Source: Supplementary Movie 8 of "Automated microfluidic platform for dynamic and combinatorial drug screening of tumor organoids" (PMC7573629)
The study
The authors build an automated microfluidic device with 200 small chambers for 3D culture in Matrigel, supplied with fluid from overlying channels, and use it to culture and image patient-derived pancreatic ductal adenocarcinoma (PDAC) organoids and to test drugs on them.

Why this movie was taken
It is part of the basic description of culture on the device, before any drug treatment. Tumour cells from patient 3, dissociated to single cells, were embedded in 70% Matrigel and 30% growth medium and pipetted into the chambers; medium was exchanged automatically. The movie is a single panel, in grey-scale phase contrast with a 10x objective and no fluorescent marker, showing one culture chamber. The printed clock runs from 0 to 168 hr over 43 frames, which works out at about 4 h per frame. The length of the scale bar is not stated for the movie (bars in the related figure are 100 µm).

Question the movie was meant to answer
What happens to the size, number, shape and arrangement of this patient's cells during a week of culture on the device?

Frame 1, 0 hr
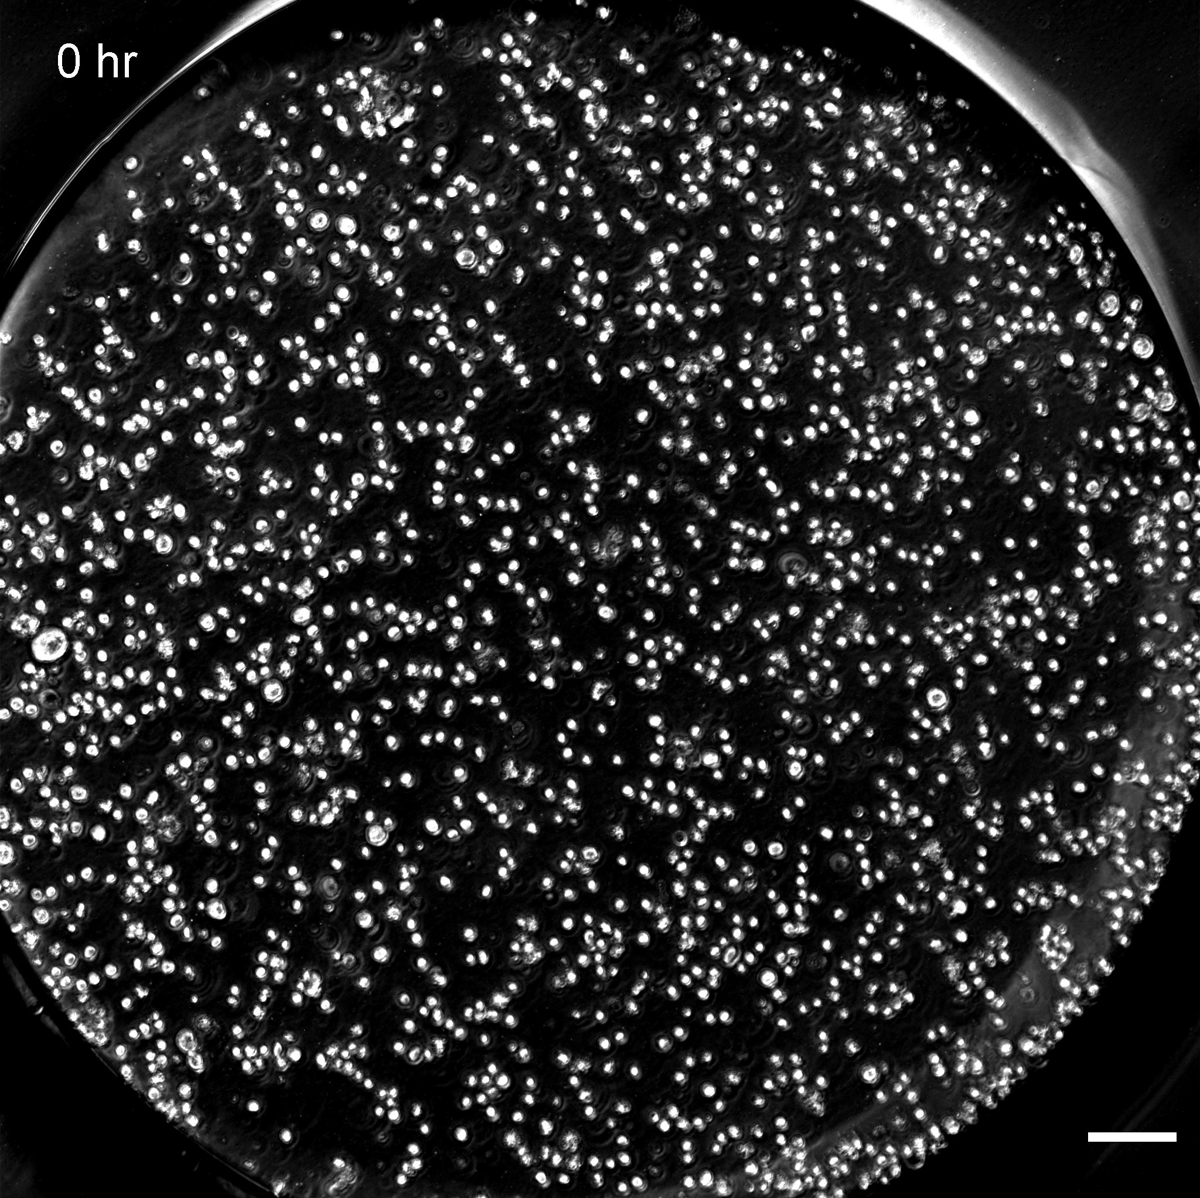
The system is a population of pancreatic ductal adenocarcinoma cells from patient 3, separated from one another and suspended in a gel they can rebuild tissue in. Matrigel supplies laminin and collagen IV, which epithelial cells bind through integrins, and nutrients and growth factors diffuse in from the medium channel above. In other PDAC cultures, surviving cells divide, hold their daughters together through E-cadherin junctions and form solid or hollow organoids; cells can also crawl together and merge. The week ahead tests which of these routes this patient's cells take, and how many cells contribute, since enlargement by division and by aggregation would leave different numbers and arrangements.

At the start the tissue has almost no architecture. Well over a thousand cells, mostly single, are rounded and refractile, with no visible protrusions, as expected of cells that have just lost their neighbours and not yet spread on matrix. They lie at several depths, since some are sharp and others blurred by defocus rings. Many sit within a cell diameter or two of others, so contact would need little travel. A few loose clumps and larger round bodies are probably incompletely dissociated fragments or unusually large cells. Phase contrast alone cannot yet show which cells are viable.

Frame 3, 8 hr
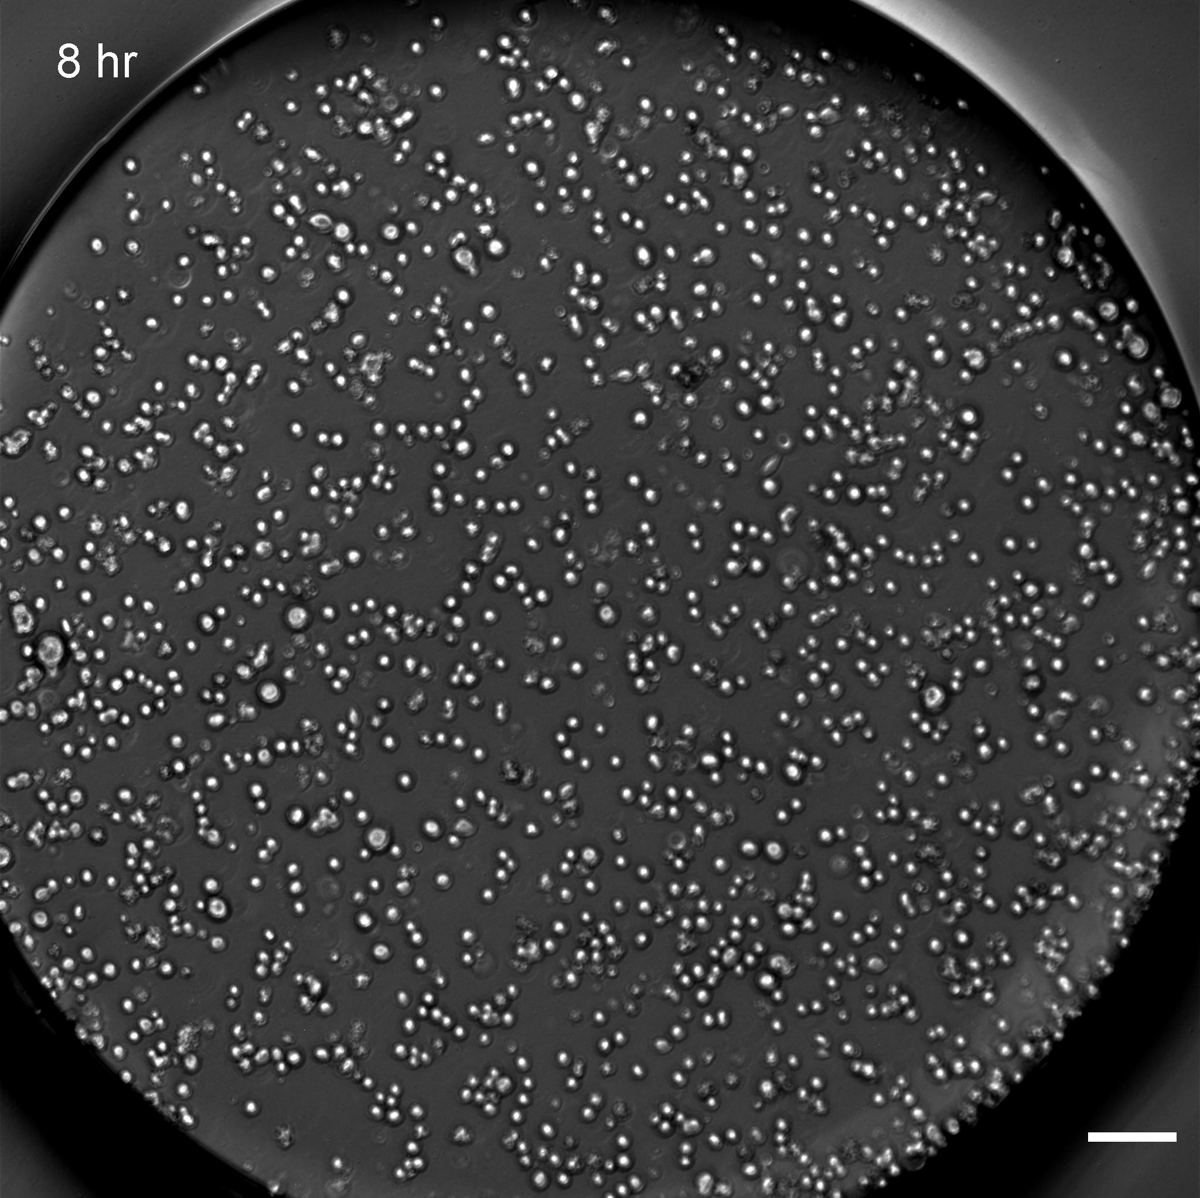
Most of the cells are still settling into the gel and have not yet begun to build tissue. In the first 8 hours the same rows and loose groups of rounded cells remain recognisable, with only small local displacements. The matrix therefore holds most cells in place, and neither widespread gathering nor a clear rise in number has occurred. A lag like this is expected after dissociation, while cells probably restore surface integrins and cadherins and re-enter the cell cycle.

A minority are already changing shape: a few larger cells have become oval or drawn out to a taper, suggesting that they have gripped the matrix and begun pushing or pulling on it with actin. These are probably among the viable, motile cells. Irregular, granular bodies among the smooth cells may be dying cells or debris, but the changed contrast and focus make them easier to see, so they do not establish new death.

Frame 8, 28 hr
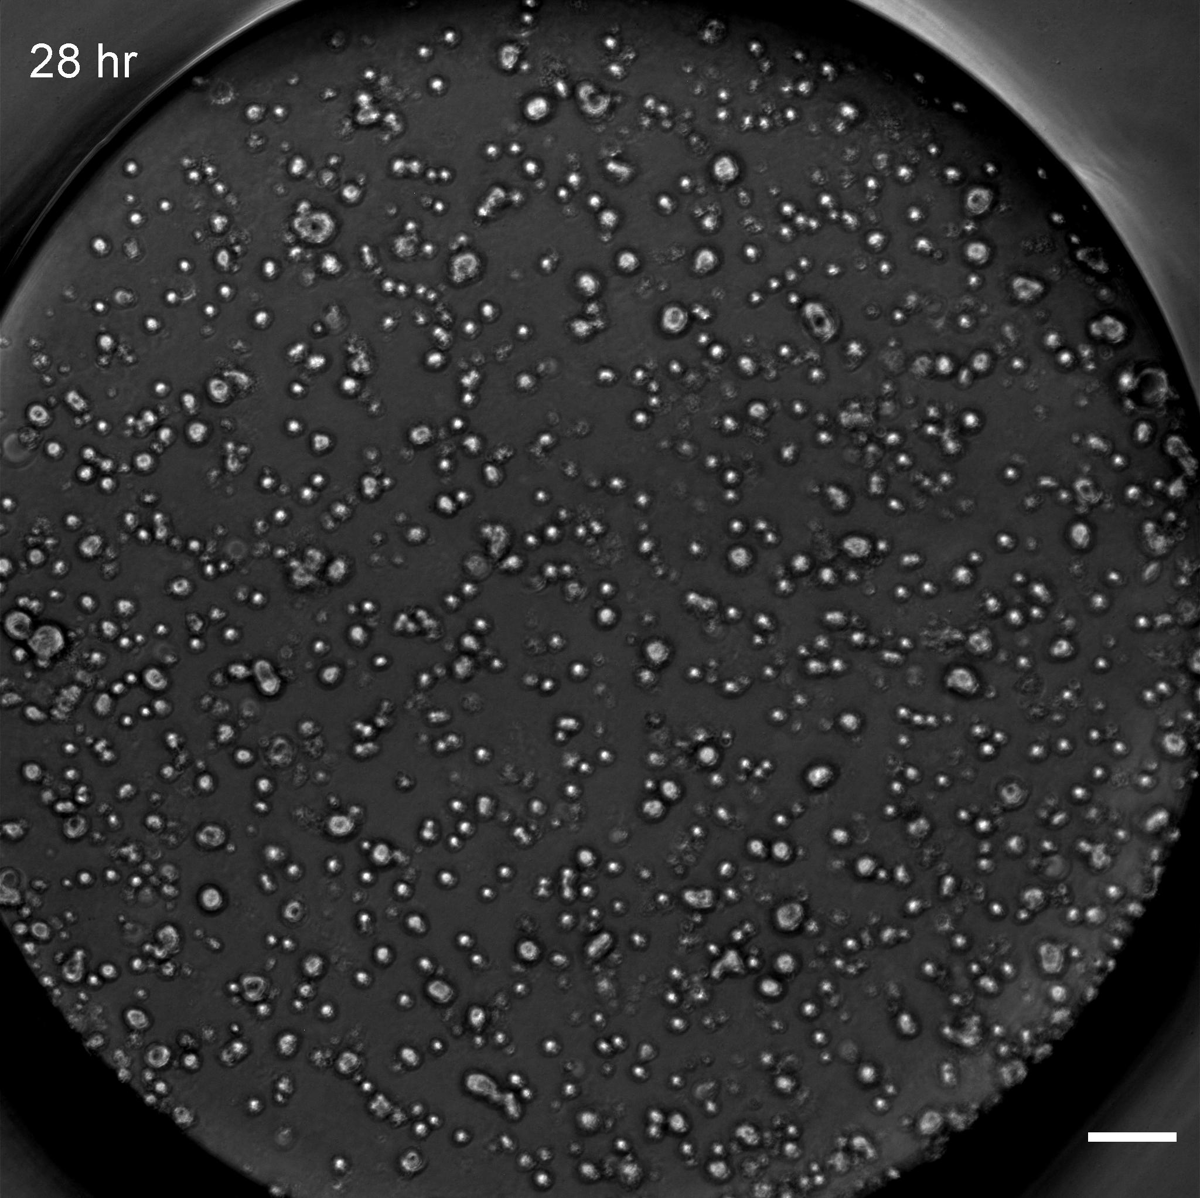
The cells have left the lag and begun assembling into multicellular bodies, mainly, it seems, by joining neighbours. Over these 20 hours the separate objects become fewer while larger, compact bodies appear throughout the chamber, and many of the close rows and groups of single cells break up. Division alone would enlarge clusters without removing their neighbours, though it may contribute, and death or focus drift could account for some lost cells. Near one wall, two large bodies gradually close the gap between them and now touch but have not fused, so the matrix no longer confines cells as firmly as it seemed to at 8 hr.

Such gathering probably needs integrin-based crawling or traction through the gel, then cadherin adhesion and actomyosin tension to round up the cluster. Peanut-shaped bodies fit incomplete merging. Many small, round cells remain apart, perhaps nonviable, quiescent or simply out of reach. A few bodies have dark centres, but phase contrast cannot establish lumens.

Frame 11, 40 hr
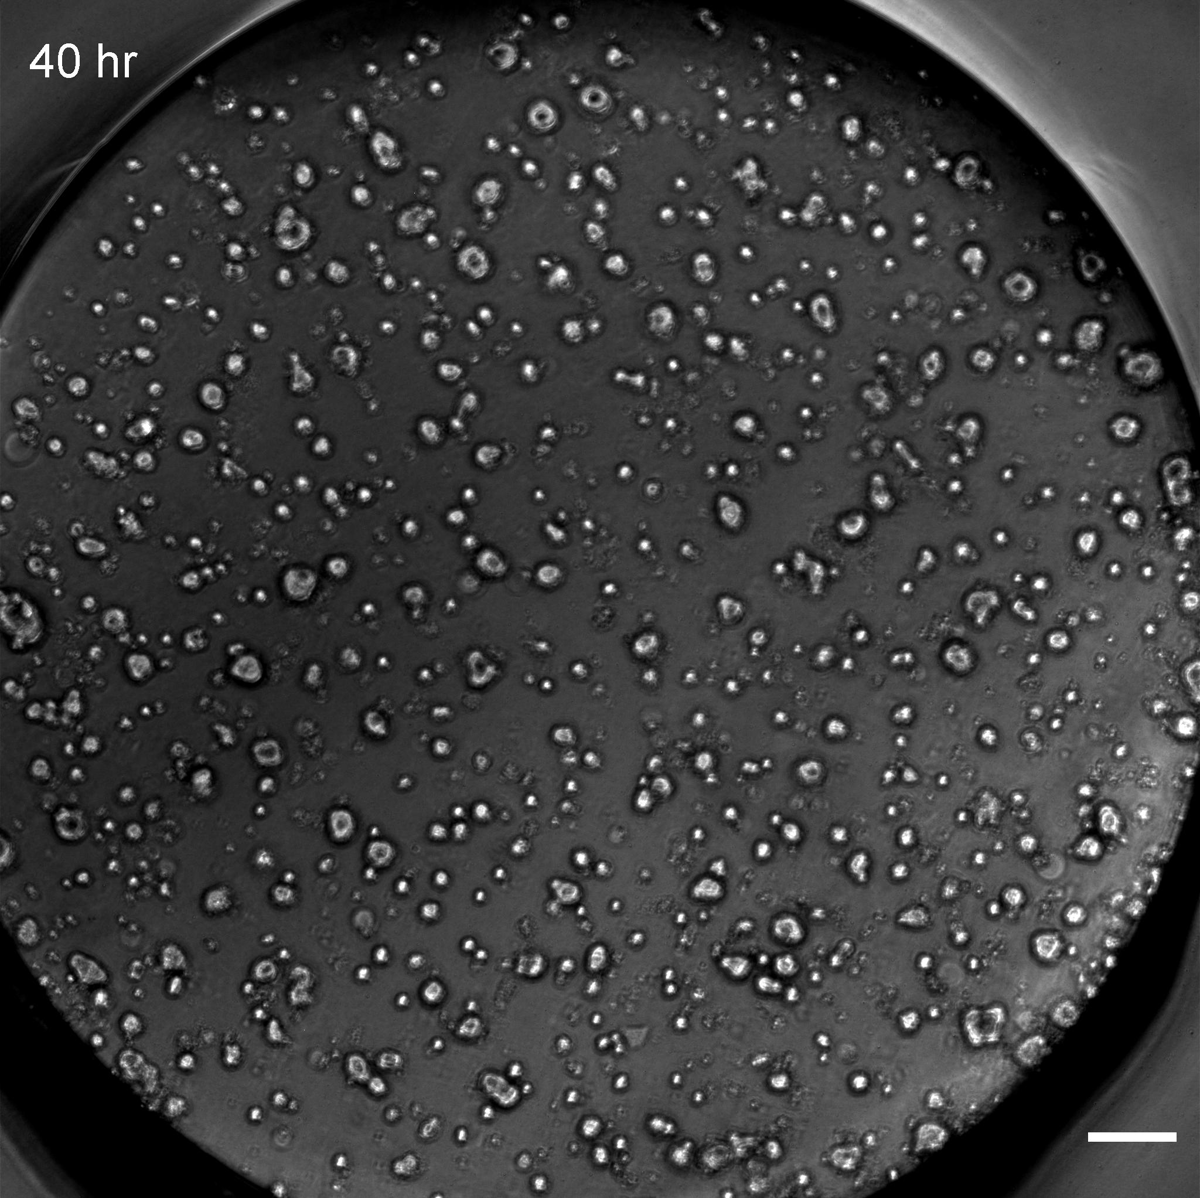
Assembly continues, and contact is now turning into shared tissue. The two bodies left touching at the wall at 28 hr become one within about 4 hours, and remain a single oval, textured mass at 40 hr. Fusion that fast is too quick for division to explain; cadherin junctions probably zip the surfaces together while cortical actomyosin pulls the joint body toward a rounder outline. Near the opposite wall, a loose granular clump likewise tightens into a compact body with a bright rim. Across the chamber, separate objects become fewer and the larger bodies more common.

Proximity alone is not enough: a tight group of medium-sized bodies stays separate throughout, perhaps held apart by matrix or differing in depth. Tapered outlines suggest other bodies are still pulling on the gel. More bodies show dark centres, perhaps early lumens, though halo optics could mimic this. Speckled material between them probably includes dying cells, so death may also contribute to the falling count.

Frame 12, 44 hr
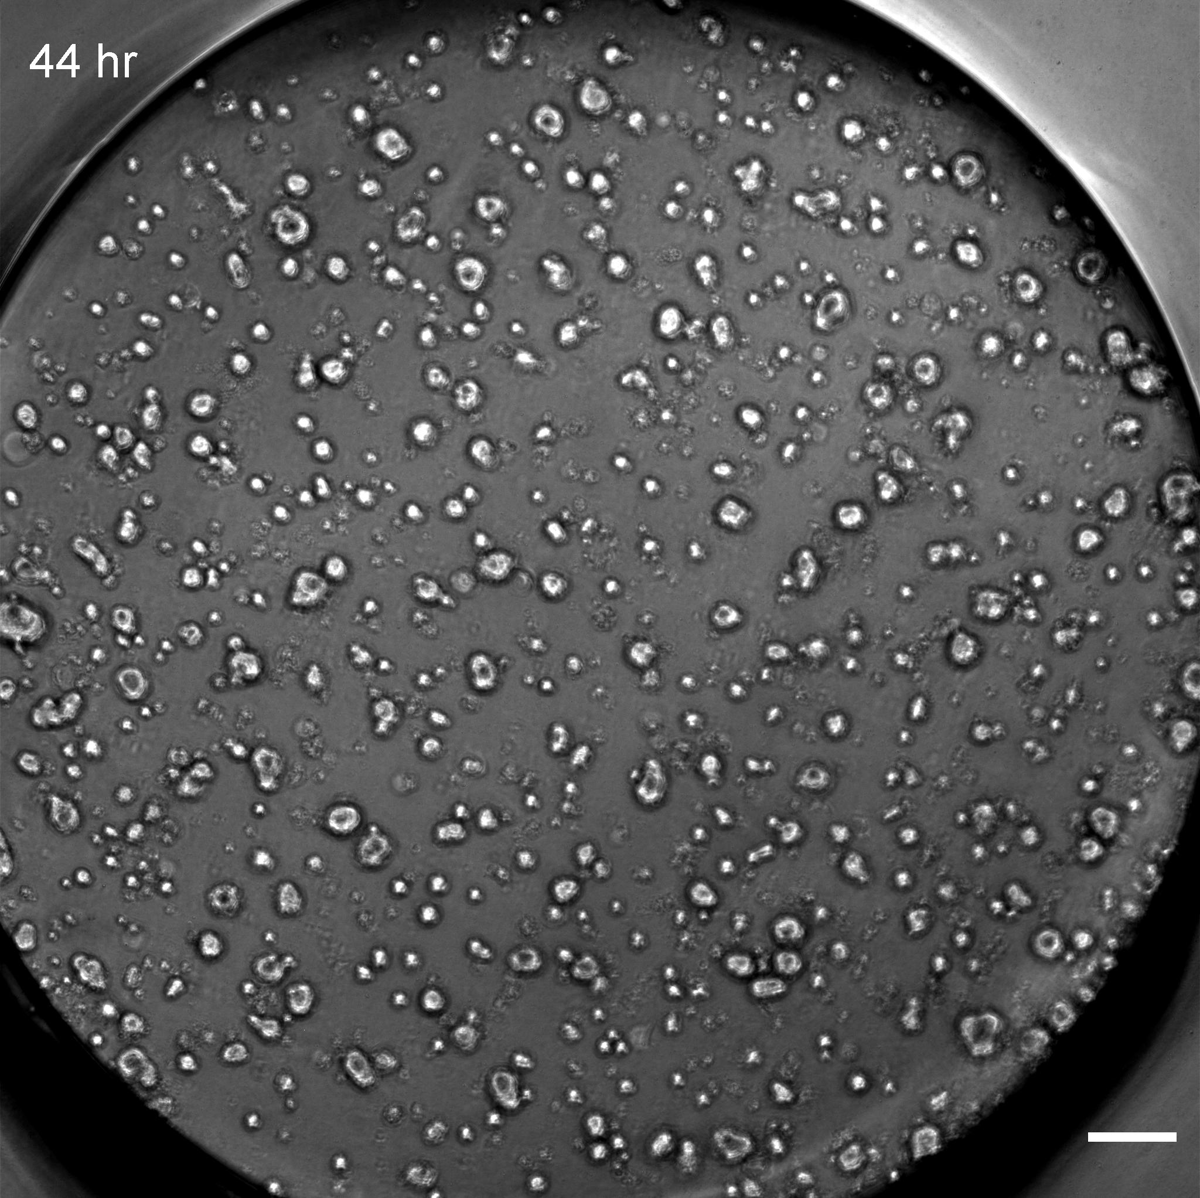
Assembly continues at a local scale, and newly joined bodies are now being reshaped into compact tissue. Near the chamber's middle, an irregular, lobed clump tightens into a smoother oval. Two neighbouring bodies below it become one elongated mass, and near the wall a short chain of small bodies draws into a single one. The smoothing probably reflects cadherin contacts spreading while cortical actomyosin shortens the exposed surface.

The tight group noted at 40 hr still has not fused as a whole, but its members change: a tapered one rounds up, and an elongated one lengthens into a rod, apparently by taking in a small neighbour. Contact therefore advances unevenly, and rounding can occur without fusion.

One upper body loses most of its dark centre while others keep theirs, so single-frame dark centres are weak evidence for lumens. Many small round cells remain unincorporated, and speckled material persists between the bodies, consistent with some death.

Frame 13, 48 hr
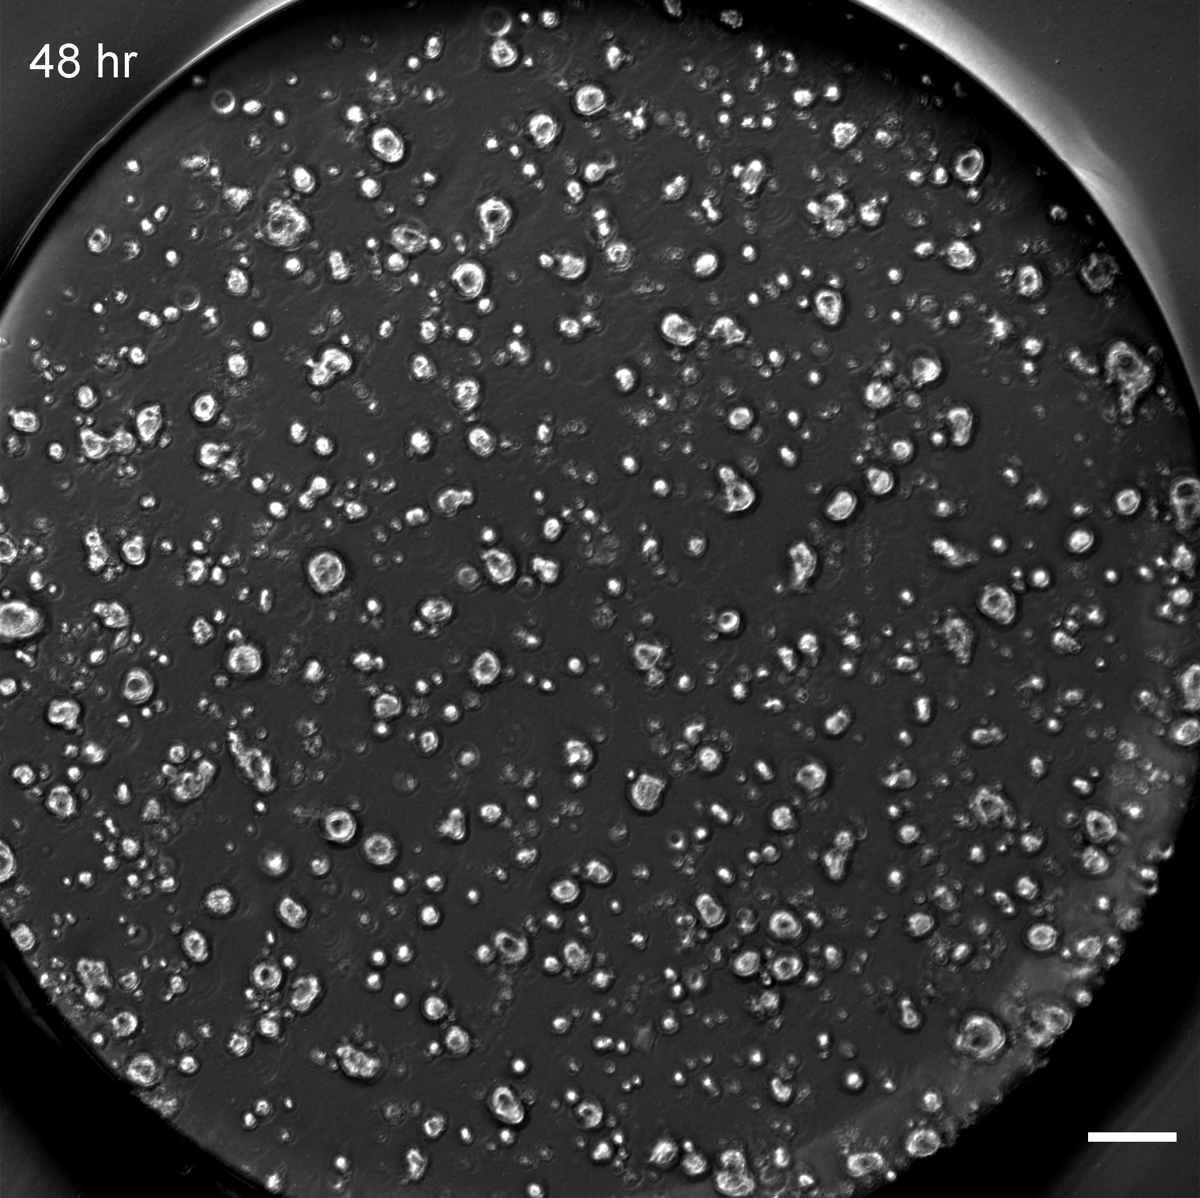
Fusion and compaction continue, but some bodies now lose their smooth outline, so assembly is not a steady march toward spheres. Left of centre, a large body and its neighbour become one smooth, rounded mass within 4 hours, and a lobed clump near the lower wall rounds up. Near the opposite wall, two adjoining bodies become one large mass with a trailing tail, probably including the small clump that lay just below them. The tail suggests that contact has outpaced cortical rounding.

Elsewhere, a compact oval stretches into a ragged streak and a paired body draws out to a taper, probably because cells are pulling on matrix or crawling collectively. One ring-like body at the upper wall turns dim and granular, perhaps through death, although defocus could contribute.

The tight group still has not fused, but its rod-shaped member is no longer recognisable. Dark centres persist in several bodies, which makes lumens somewhat more plausible there, but changed focus and contrast leave this unproven.

